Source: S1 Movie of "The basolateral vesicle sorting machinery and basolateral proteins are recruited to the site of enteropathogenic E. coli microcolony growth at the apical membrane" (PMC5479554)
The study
The authors infect layers of MDCK cells (dog kidney epithelial cells) with EPEC, a gut pathogen that lives on the outside of epithelial cells. They use live and fixed-cell microscopy to examine where the bacteria settle and whether the host cell's apical-basolateral polarity and vesicle traffic are altered there.

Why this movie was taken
It is part of the first experiments, which examine how EPEC interacts with the surface of a cell layer. MDCK cells were grown on collagen-coated glass as a semi-polarized monolayer, and live EPEC (strain E2348) were added directly into the heated chamber on the microscope, with imaging begun directly afterwards. This is a single-panel, greyscale transmitted-light (DIC) movie; no fluorescent marker is shown. It was taken with a 100x objective, one frame per minute; the printed clock runs from 0 to 92 min. No scale bar is visible in the first and last frames. It is not stated whether clock zero is exactly the time of bacterial addition.

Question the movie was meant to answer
Where on the surface of the cell layer do bacteria attach, and what do they do over time after that?

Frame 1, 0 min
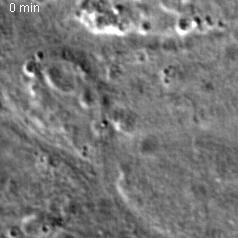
MDCK cells are kidney epithelial cells that seal to their neighbours through tight and adherens junctions, which separate a free apical membrane from the lateral and basal membranes. On collagen-coated glass this layer is only semi-polarized, so the cells are flat and their junctions and apical domains are probably less mature than on a filter. EPEC stays outside the cell: in other work, its bundle-forming pili make the first contact and tether bacteria to one another in microcolonies. A type III secretion system then injects Tir, which binds bacterial intimin and drives actin assembly beneath the bacterium. The experiment asks whether bacteria land anywhere on the apical surface or favour particular sites such as cell borders, and whether they then stay, move or multiply.

At clock zero the monolayer looks continuous and undisturbed. Long, shallow ridges running obliquely between smooth expanses are probably cell-cell borders, where neighbouring membranes meet. Small round granules and vesicles, probably organelles or lipid droplets, cluster around an oval body. That body spans only about an eighth of the field, itself probably 20-25 µm wide at this magnification, so it is too small for a nucleus and is more likely a vacuole. I see no unambiguous rod-shaped bacterium attached, so this serves as a near-baseline state, although some small dense bodies could be bacteria seen end-on.

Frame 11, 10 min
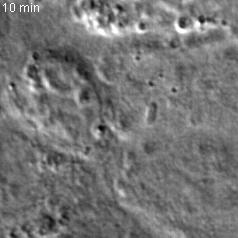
A first bacterium has settled on the smooth apical expanse of an MDCK cell, one to two body lengths from the nearest probable border, and it is held loosely. At 1 min a strong, compact relief flares between that border and the later landing site, perhaps a bacterium touching down upright or a host ruffle, so the very first contact point is uncertain. The rod lies flat from 2 min. By 10 min its long axis has swung through about 140 degrees, while its centre shifts by no more than half its length.

At 6 min only a short, faint body remains at the site, and a flat rod is back at 7 min. The bacterium probably tipped up on one pole, though replacement by another within a minute cannot be excluded. Pivoting and tipping suggest one or a few contacts, such as pili, pushed by residual flagellar activity, fluid or membrane movement. Intimin-Tir binding along the body should restrain such turning, so firm attachment seems unlikely yet, though DIC cannot show it. The rod has not visibly divided.

The faint band beside the granule-rich ridge is present from the start and is probably the slope of that border. The host's small granules spread apart within minutes, consistent with ongoing organelle traffic, while the layer stays continuous.

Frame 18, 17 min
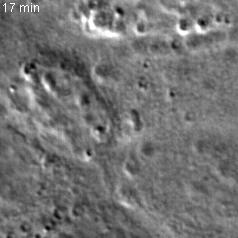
The bacterium is now moving slowly over the apical surface while staying attached, and it is approaching the curved ridge that is probably a cell border. It shifts by nearly nine-tenths of its own length in seven minutes, mostly after 12 min, and its long axis tilts by only about 20 degrees, so its rotation is more restrained than before. Neighbouring granules move in other directions and the larger round body beside it hardly shifts, so stage drift cannot explain this.

Free swimming would be far faster. After 12 min the bacterium covers about a sixth of its length per minute, roughly 0.3 µm/min if the rod is 2 µm long. On fibroblasts, EPEC on actin pedestals averaged 0.39 µm/min and pedestal-deficient bacteria, moved by the host membrane, 0.19 µm/min (PMC5557606). Speed therefore cannot separate membrane or cortical flow, pilus retraction and actin-based motility, although pedestals would be early here. The ridge also reaches toward the bacterium, so both contribute to the narrowing gap.

Along the ridge, the host surface forms small, rounded relief that changes within minutes, perhaps ruffles or vacuoles. No division is clear, and one bacterium cannot establish a preference for borders.

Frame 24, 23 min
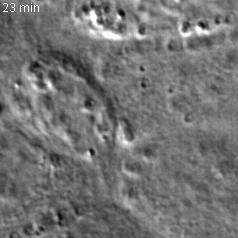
The bacterium has now reached the curved ridge and lies beside it, so it has travelled over the apical surface to a probable cell border after lying away from it. It covers about half its length in six minutes, mostly after 19 min. It tilts only slightly, ending roughly parallel to the nearby ridge. The ridge hardly advances now, so the bacterium itself closes most of the remaining gap. The round body below it and several small granules barely move, which argues against the whole cell shifting. Local cortical flow or pilus retraction remains possible, since those organelles probably lie deeper than the membrane.

From about 18-19 min, as it closes the last gap, the relief along the bacterium's border-facing side nearly doubles. The host membrane may be rising around it, as an early pedestal would require, but a change in tilt or focus, or simply contact with the sloping border, could give the same contrast. The rod has not clearly divided, and no second bacterium has clearly joined it. Staying here would suggest capture at the border; drifting on would suggest chance contact.

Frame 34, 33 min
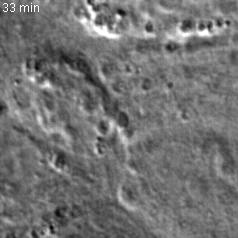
The bacterium stays at the probable cell border for all ten minutes, which fits capture there better than chance contact. Its lower end keeps the same place to within about a tenth of its length, so it is parked rather than sliding along the border.

The strong relief on its border-facing side is sharpest by about 26 min, then thins into a narrow line that continues past the bacterium. This probably marks the membrane edge, and it weakens my earlier suggestion of a rising pedestal. By 33 min the upper part of the bacterium has become a dense, rounder body and the lower end a fainter one. It may be tipping, or constricting before division, but a focus change or membrane lying over its lower end could look similar.

In the adjacent cell, a rounded vesicle becomes clearer near the border and small granules shift toward it, though this cannot establish directed traffic. A curved fold well away on the apical surface at 33 min is about two bacterial lengths long and continues a faint arc that runs from the bacterium, so it is probably host-surface relief, such as a ruffle, rather than an arriving bacterium.

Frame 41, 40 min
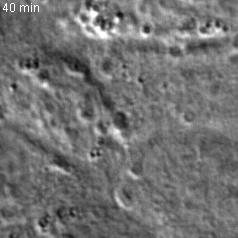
The bacterium remains parked at the probable cell border, with its lower end in the same place throughout these seven minutes. This strengthens the case for capture, although DIC cannot show whether pili or intimin-Tir binding now holds it. It stays short and broad, clearly wider than the slim rod that arrived, with a fainter lower end at 35-37 min but no clear separation into daughters.

The host membrane beside it again shows thick relief, and the faint arc already present at 33 min leads away across the apical surface. The ridge, the line beyond the bacterium and this arc converge nearby. Three cells may meet here, but the arc also bounds a smooth area about five bacterial lengths across, so it could instead be the edge of a nucleus. By 38-40 min the ridge just behind the bacterium looks like a separate short rod, which could be a second bacterium in line or only uneven membrane.

The fold far out on the apical surface fades within a minute, as a passing ruffle would. The small granules now sit further from the border, weakening any idea of directed traffic toward it.

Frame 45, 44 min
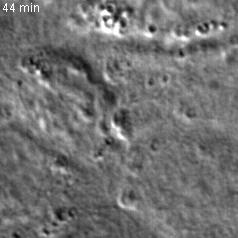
The bacterium stays put at the probable cell border, now for some 20 minutes, so capture is still the best reading. Its centre barely shifts while the ridge and organelles around it change, which suggests that it is anchored to a stable part of the host surface. Its dense outline becomes longer and uneven by 43-44 min and is now about twice as wide as the rod that arrived. One rod tipping back to lie flat would not look so wide; a second bacterium lying alongside, or host membrane raised against the first, fits better. I see no clear division between daughters.

The host membrane also changes. The ridge leading to the bacterium thickens from 41 min, and the strong relief on its border-facing side persists, hugging it more closely by 44 min. Local actin-driven membrane remodelling could do this, yet DIC cannot separate that from a tilt in the surface. The possible second rod blends into the ridge, then reappears as a broader lobe, so uneven membrane now seems at least as likely as another bacterium.

In the neighbouring cell, one vesicle fades by 44 min and small granules move independently, so ordinary organelle traffic continues.

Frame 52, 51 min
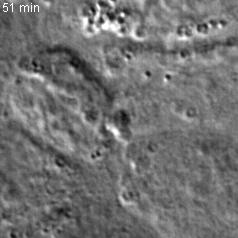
The bacterium stays anchored while the border around it becomes better defined, and it sits where three lines converge. The curved ridge leads to it from one side. A thin line, clear from about 45-46 min, runs on from its far end to the rounded body beyond, and the faint arc leaves across the apical surface. This fits capture at a three-cell corner if all three are borders, but the arc could be the edge of an underlying nucleus, and DIC cannot identify the junctions themselves. A two-cell border is supported more firmly than a corner.

The ridge loses its kinks by about 48 min and becomes a smoother, narrower curve. Junctional actomyosin tension straightens borders in other epithelia and could do so here, although sharper granules nearby suggest that focus also shifted slightly. The lobe behind the bacterium shrinks into the ridge's tapered end, so it was probably membrane rather than a second rod. A small round body appears within the ridge at 49-50 min, probably a vesicle.

The bacterium looks compact at 47-48 min, then lengthens slightly, keeping its broad outline, and shows a fainter lower lobe by 51 min, without clear division.

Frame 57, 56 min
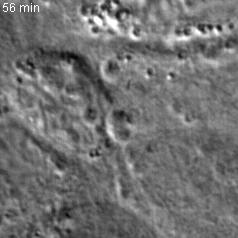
The bacterium stays anchored at the probable border, possibly a three-cell corner, but it now looks like two bodies pressed together. The fainter lower lobe seen at 51 min persists in every frame, its centre just under one rod length from that of the upper body, and by 56 min a paler gap separates the two. The pair is also about a fifth longer than the rod that reached the border. This makes growth with constriction or early division more plausible than before, although a second attached bacterium, a tilted rod or uneven membrane around one rod would look similar, and no daughter has moved away.

The host surface changes beside it. The strong, blocky relief on the border-facing side thins from about 53 min into a smooth rim curving around the side and lower end of the bacterium. Host membrane may be cupping it, but DIC cannot show actin or intimin-Tir binding.

Beyond the bacterium, the single thin line resolves into two diverging lines by 56 min, perhaps two membrane edges or overlapping cells. The curved ridge bows slightly outward, and a vesicle beside it becomes sharply rimmed without clear growth, probably by moving into focus.

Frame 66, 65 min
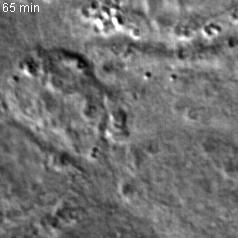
The bacterium remains anchored at the probable border, now for about 40 minutes, and the lower body at its end proves lasting. The pair looks blunt and boxy at 59-60 min, yet a fainter lower body stays in the same place just under one rod length from the upper one. The upper body turns denser and angular from 62 min. At 64 min a pale gap again separates it from a narrow lower band, and by 65 min a dark strip joins them along one side. Growth with incomplete division fits this persistence best, as do two touching bacteria; one tilting rod fits less well. No daughter has moved away.

The smooth rim seen at 56 min does not last: it breaks into thick, uneven relief, so stable cupping looks less likely than continuing membrane remodelling, perhaps actin-driven. The ridge's end nearest the bacterium fades after 60 min while its bend stays strong, so the border is probably changing height or tilt locally. Beyond the bacterium, the diverging lines fade and the rounded, vesicle-like body, visible since early in the movie, gains a fuller rim by 64 min, though a focus shift may contribute.

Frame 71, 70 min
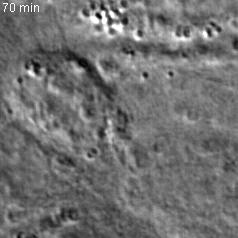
The anchored EPEC now looks like an end-to-end pair at the probable border, where it has been for about 45 minutes. The upper body becomes a distinct oval by 66-67 min, with one or two narrow bands below it. These bands change in strength, but a lower body remains in every frame and drifts only slightly further from the upper one. Its persistence for nearly 20 minutes fits two daughters that have not separated, or a second attached bacterium, better than a passing tilt. DIC cannot show a septum, so division remains probable rather than shown.

The host surface around the pair keeps changing. The strong relief on its border-facing side breaks up after 66 min into thin, irregular folds that run past the bacteria by 69-70 min. The rounded body beyond has a complete rim at 67 min, then fades to its faintest so far by 70 min. A vacuole or membrane swelling could be collapsing, although sharper granules at 70 min suggest that some of this is a focus shift.

The ridge's end nearest the bacteria thickens again by 69-70 min, so its earlier fading was not lasting loss of the border. The small vesicle stays at its bend.

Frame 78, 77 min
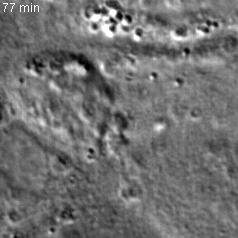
The anchored EPEC remains an end-to-end pair at the probable border, now for more than 50 minutes, while the host membrane around it keeps remodelling. At 71-74 min it shows as a slim, dark-rimmed oval with a narrower body at its lower end. By 76-77 min the rounder upper body and the small, dense lower one are more clearly divided by a narrow waist. A second body has now held this position for about 25 minutes, so unseparated daughters are the likeliest reading, although a separate bacterium that joined end-on is possible and neither part has moved off.

The thin folds on the border-facing side give way to a thick, kinked band from about 74 min, and the ridge's bend gains stronger relief by 77 min. Actin-driven ruffling or a local change in height could explain both. Beyond the pair, the rounded body regains its rim from 73-74 min in the same place, so it had faded from view rather than been lost.

At 76 min a compact body appears on the open apical surface, and within a minute it shifts about one bacterial length toward the pair. It could be another bacterium, seen end-on and loosely held, or a passing ruffle.

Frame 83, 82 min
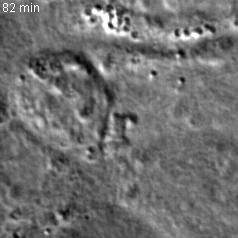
Another EPEC has probably joined the anchored pair at the border. From 80 min the upper body turns broad and angular, and at 82 min a rod-like arm juts out from it over the apical surface, nearly at a right angle. It appears within one minute while both the upper and lower bodies stay in place, which fits a newly arrived bacterium better than one lobe bending away. A daughter swinging out after division remains possible. Bundle-forming pili hold EPEC together in microcolonies in other work, but no pili are visible here, and one frame cannot show that the contact will last.

The compact body on the open apical surface is gone by 78 min, so it did not attach there; it cannot be traced to the new arm.

The host border also changes: the kinked band beside the bacteria thins abruptly at 82 min into a line continuous with the curved ridge. Junctional tension or flattening ruffles could cause this, as could a slight focus shift. The rounded body beyond fades again but keeps its place.

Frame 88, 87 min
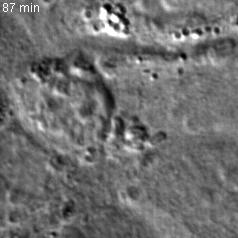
The anchored EPEC pair holds its place at the probable border while its companion swings loose but stays close, and several more bodies then appear beside it within a minute. The arm is gone at 83 min, replaced by a compact round body touching the pair. This moves over the apical surface to about one and a half bacterial lengths away by 85 min and pauses there at 86 min. It is probably the same companion, now upright and seen end-on, held by one pole; a host membrane bleb would look similar. The contact I described at 82 min was therefore brief, but the companion has not been seen to leave the area.

By 86 min the round body looks ring-like, probably tilting or shifting in focus. At 87 min a lobed cluster fills the gap beside the anchored rod, with a fainter, elongated body further out that may be the tilted companion. Several bacteria in one minute is far too fast for multiplication, so a small group probably landed, perhaps bound by pili as an early microcolony. Bacteria changing posture or a collapsing bleb could contribute.

The anchored pair remains a slim oval with a small lower body. The ridge's relief weakens at its bend and strengthens nearer the bacteria, so border remodelling continues.

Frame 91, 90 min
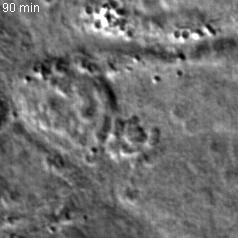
The group of bodies beside the anchored EPEC has held for three minutes, so it now looks more like an early microcolony at the probable border than a brief contact. The anchored rod stays put while the lobed cluster keeps its place beside it. The outermost body swings from oblique to roughly parallel with the rod and moves slightly inward by 90 min. Pili could tether and draw in such a neighbour, although none are visible. Several lobes arose within one minute, too quickly for growth from one bacterium, so recruitment remains the better reading, but their number is uncertain and some may be host membrane.

Host relief curves around the cluster's lower side by 89-90 min, perhaps ruffled or lifted membrane; DIC cannot show a pedestal. The curved ridge narrows from 89 min, and its lower end now stands apart as a rod-like segment alongside the anchored bacterium. That segment lined the border before the cluster formed, so it is probably membrane rather than another bacterium. Granules sharpen as well, so a slight focus shift probably contributes.

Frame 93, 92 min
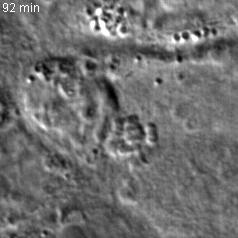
The early microcolony stays assembled at the probable cell border to the end of the movie, five minutes after it formed. The anchored EPEC, there for almost 70 minutes, can now hardly be told apart from the bodies packed against it. Its outermost neighbour becomes a clear, straight rod roughly parallel to it and edges slightly closer to the lobed cluster. A slim body at the lower edge sharpens, but something dense lay there well before the cluster, so it may be a host vesicle or fold rather than a bacterium. Bundle-forming pili probably hold the group together, but the number of bacteria remains uncertain, and no separating daughters are visible.

The rod-like segment along the border keeps its place, as membrane would. The curved ridge thickens again by 92 min, and granules in the adjacent cell rearrange, so the host stays active without visible loss of the layer.

Overall, this site shows a loosely held bacterium on the apical surface, movement to a probable border, lasting capture there with a persistent second body at its end, and late recruitment. One site cannot prove a general preference for borders, the three-cell corner is unproven, and DIC cannot show pedestals or polarity changes.

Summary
MDCK cells form a flat layer with free apical surfaces joined along borders. EPEC stays outside, and in other work it uses pili for first contact and clustering, then Tir-intimin binding and actin for firm attachment. At 0 min I saw no certain bacterium. From 2 min one rod lay on the apical surface, and by 10 min it had pivoted through about 140 degrees and briefly lost its rod outline (6 min), so it was loosely held. From 12 to 23 min it crept about 1.3 body lengths to a ridge that is probably a cell border, far slower than swimming. It then stayed for almost 70 minutes. It broadened by 44 min, and from 52 to 86 min a second body lay at its lower end, probably a daughter that had not separated. A companion touched it at 82 min and moved about one and a half lengths away by 85 min. At 87 min several bodies appeared beside it within a minute, and this probable microcolony lasted to 92 min. The host layer stayed continuous.

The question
The movie answers partly. One EPEC lay on the apical surface one to two lengths from a border (2-10 min), moved to that probable border (17-23 min), stayed there (33, 56, 77 min) and ended within a probable microcolony (87-92 min). Loose and lasting attachment were therefore at different places, although a flare beside the border at 1 min leaves the very first contact uncertain. A compact body on the open surface at 76-77 min, if a bacterium, did not stay. The persistent second body suggests slow growth at the site, whereas the late cluster formed far too fast for division and indicates recruitment. One site in one field cannot establish a preference for borders. Without a junction marker the border is inferred, and the three-cell corner is only possible, since one of its lines could be the edge of a nucleus. DIC shows neither pedestals nor polarity.

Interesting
First, growth and recruitment seem to occur at the same place. The pair held for over half an hour before a cluster arrived within a minute. It may make the site stickier through pili or an altered host surface, or arrivals may be chance. Confidence is moderate for recruitment and division, low for mechanism. Mixing two differently labelled strains would separate arrival from division, and a pilus mutant would test tethering.

Second, the bacterium crept over the apical surface and then stopped at the ridge. Assuming a 2 µm rod, it moved at about 0.2-0.3 µm/min, between published averages for pedestal-deficient and pedestal-forming bacteria on fibroblasts (0.19 and 0.39 µm/min, PMC5557606). In that study EHEC-type bacteria on pedestals paused and divided at cell junctions. The movement here is clear, but its cause is not. Inert beads, retraction or Tir mutants, and live actin and ZO-1 markers would distinguish the causes.

Third, the ridge gained relief and a rounded body beyond it faded and returned in the same place (70, 77 min). An uninfected cell in the study's second movie also more than doubled its border relief over about 80 min, so such remodelling need not be a response to EPEC. Focus shifts may contribute. Myosin and membrane markers in z-stacks, with matched uninfected layers, would test this.

